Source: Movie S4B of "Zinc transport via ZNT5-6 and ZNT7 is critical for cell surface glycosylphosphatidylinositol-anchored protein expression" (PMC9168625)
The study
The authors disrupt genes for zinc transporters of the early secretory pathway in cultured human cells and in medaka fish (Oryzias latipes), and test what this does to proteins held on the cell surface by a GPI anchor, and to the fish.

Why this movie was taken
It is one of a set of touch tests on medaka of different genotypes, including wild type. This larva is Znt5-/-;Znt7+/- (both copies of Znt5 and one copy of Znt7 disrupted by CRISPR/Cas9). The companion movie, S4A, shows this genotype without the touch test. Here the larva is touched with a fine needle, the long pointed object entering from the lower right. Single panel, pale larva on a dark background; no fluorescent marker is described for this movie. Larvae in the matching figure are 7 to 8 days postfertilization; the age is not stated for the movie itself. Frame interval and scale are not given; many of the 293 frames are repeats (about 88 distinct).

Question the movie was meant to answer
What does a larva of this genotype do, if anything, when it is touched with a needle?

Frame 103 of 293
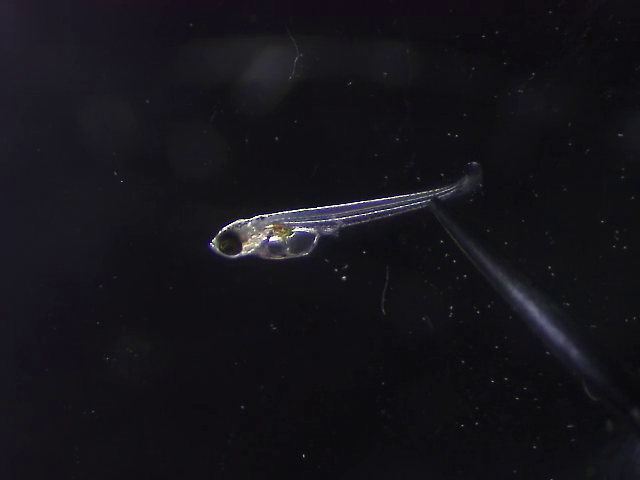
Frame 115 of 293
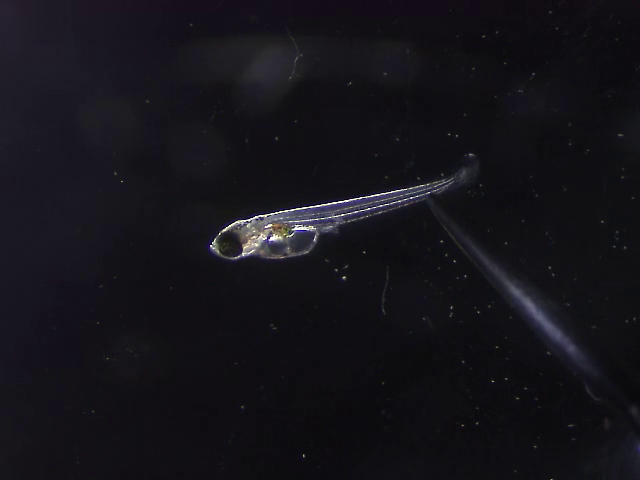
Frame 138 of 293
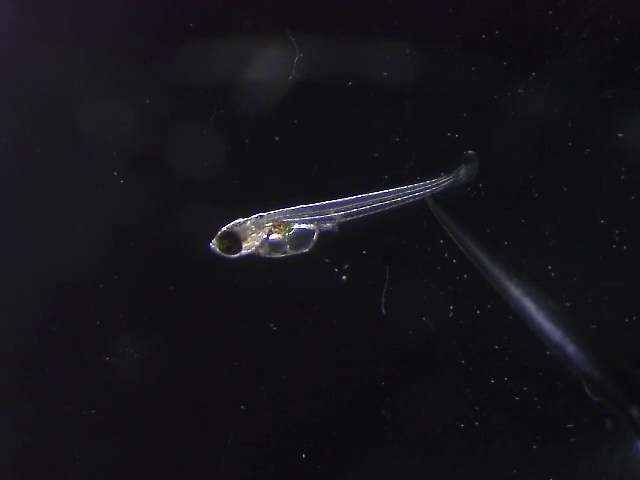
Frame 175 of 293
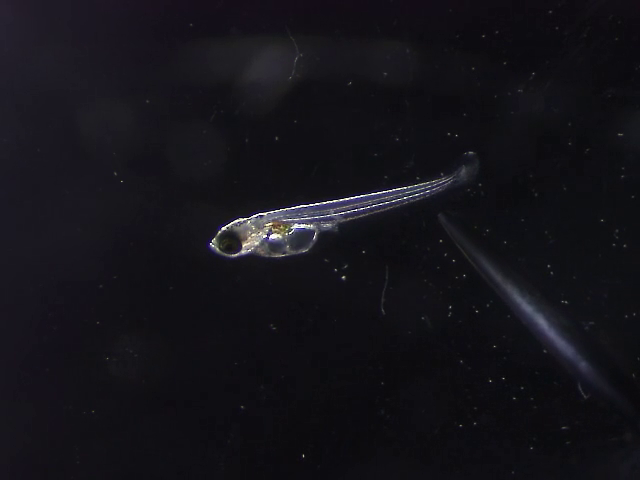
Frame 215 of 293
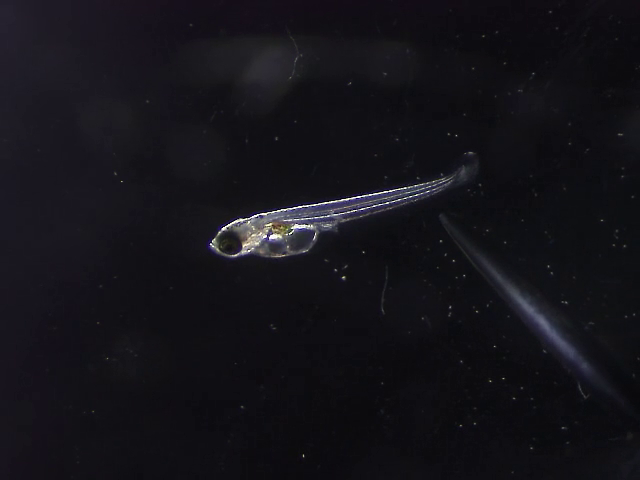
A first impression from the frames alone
Two separate touches move the larva without any visible active response. Seen: in both contacts (about 91-148 and 253-288) the tail rises only as the needle pushes, or creeps slowly as the push fades, and the head tips the other way. No bend, flick or swim follows, during contact or in the rest between touches. Known: fish larvae normally answer tail touch within tens of milliseconds. Inference: one Znt7 copy without Znt5 did not support touch-evoked movement in this larva. Repetition makes a one-off lapse less likely. The level of the failure (skin neurons, central relay, neuromuscular junction or muscle) is not resolved.

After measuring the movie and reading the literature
Poked zinc-transporter mutant fish tips but never swims
One medaka larva lacking the zinc transporter gene Znt5 and one copy of Znt7 was pushed twice with a needle and tipped almost like a stiff rod without swimming away, as its authors already reported, although small local movements suggest that it was alive.

What cannot be said comes first. One larva of this genotype is shown under touch, so the movie cannot test the genotype or say whether skin neurons, central relay, nerve-muscle junction or muscle failed. No tool calls remained to test these further.

What is seen is clear. In 2 of 2 pushes the larva does not bend, flick or swim. Its body axis sits at 7.07 degrees, steps to 10.45, holds through the rest, and steps to 13.85. Head and trunk turn by nearly the same angle and the head shifts by at most 1.9 pixels. It behaves almost like a levered rod. Almost, because bend rises by about half a degree and the tail creeps slightly after the needle stops; a weak slow contraction is not excluded. The tail starts to move near frames 98-103 and 250-255.

In contrast, 3 of 3 touched larvae of other genotypes escape: wild type, and two with one good Znt5 copy, one of them without Znt7. Two of these let the needle stay near or on the tail for over ten frames first, so gentle contact is a poor test; the mutant's tail was, however, displaced by about 13 pixels.

The first reader's interpretation is partly supported. Touch did not evoke movement in this larva, but the failure looks broader than touch: the companion movie also shows it side-on and not swimming, and the paper calls this genotype motionless and side-lying. I put this at about 60%. Stillness alone is weak evidence, since two control larvae also lay still for over 80 frames before touch, and shared debris suggests that both mutant movies show one fish. A second push is not a second animal.

The larva is probably alive. A ventral patch shows a rhythm near 2.4 Hz if playback is 30 frames per second, though a neighbouring patch is less clear. A structure behind the gill cover flicks in 9 of 75 distinct images here and 14 of 75 in the companion. It may be a pectoral fin, but in this movie it varies only 1.4 times as much as a trunk control.

The main result is in the source paper: the text cites this movie for "did not respond and remained motionless", Fig. 6F-I shows it beside responding genotypes, and the Discussion proposes broader defects than in zebrafish Pigu and Pigk mutants. The nearest outside result that I opened is a review listing zebrafish macho (pigk) as a Rohon-Beard excitability defect. What remains is small: a measurement of the passive rotation and a tentative sign of surviving local movement. Direct muscle stimulation and close-up high-speed video of several siblings would decide the level of failure.

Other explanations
(1) Touch-neuron failure alone, as listed for zebrafish macho/pigk: for, no response to 2 pushes; against, side-lying and reported motionless untouched. About 20%.
(2) Stimulus too weak: for, S2B and S3B larvae let the needle sit close to or against the tail for over ten frames before bolting, and the WT approach was faster; against, the tail was displaced about 13 px twice. About 10%.
(3) Missed fast twitch: for, repeated frames; against, resting angle stable to 0.04 deg and siblings' escapes left lasting displacement. About 5%.
(4) Dead or anaesthetised: against, local movement in the heart region and behind the gill cover; for, neither movement is identified for certain. About 5%. A moribund or generally weak larva is not excluded and falls inside the main explanation.
(5) The tail creep and 0.5 deg bend change are a weak active contraction rather than settling or edge error: cannot be excluded; about 10%, separate from the shares above.

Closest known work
PMC9168625 (opened, source): same result, same movie; new here are only the angle measurements and the local movements.
PMC4925712 (opened at keyword passages): review table listing zebrafish macho as a pigk mutation with a defect in Rohon-Beard excitability. Same GPI-anchor pathway; different species, gene and a sensory locus.
PMC10113262 (opened at keyword passages): same group's Znt5/Znt7 medaka, on pigmentation; no touch or motility result in the passages returned.
PMC4541141 (pigk/macho primary paper): tried, not in the open collection.
PMC3917250 (not opened, search abstract only): zebrafish dusp27 mutants, near-complete paralysis and greatly reduced touch response from disorganised muscle; a similar behaviour with a muscle cause.

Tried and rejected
First needle-tip segmentation and edge window failed and were replaced; the needle measure is a fitted shaft position, not a tip distance. Variance maps without registration were dominated by drift and edge flicker. S4A head drift (5.5 px, debris about 0.2 px) is slow and smooth and was not called swimming. Heart rhythm is only probable: the 2.4 Hz peak is clear in one patch (0.65 of power in S4B, 0.56 in S4A) but a neighbouring patch gives 0.36 in S4B and a 0.67 Hz peak in S4A; it assumes 30 frames/s and may be aliased. The S4B spectrum uses 98 frames, about 24 images. Snout variation correlates with the heart patch (r=0.41), so it was not called jaw movement. A touch-induced pause in flicks was rejected. Searches 25, 26, 31-33, 35 and 39 returned no other touch test in Znt5/Znt7 fish.

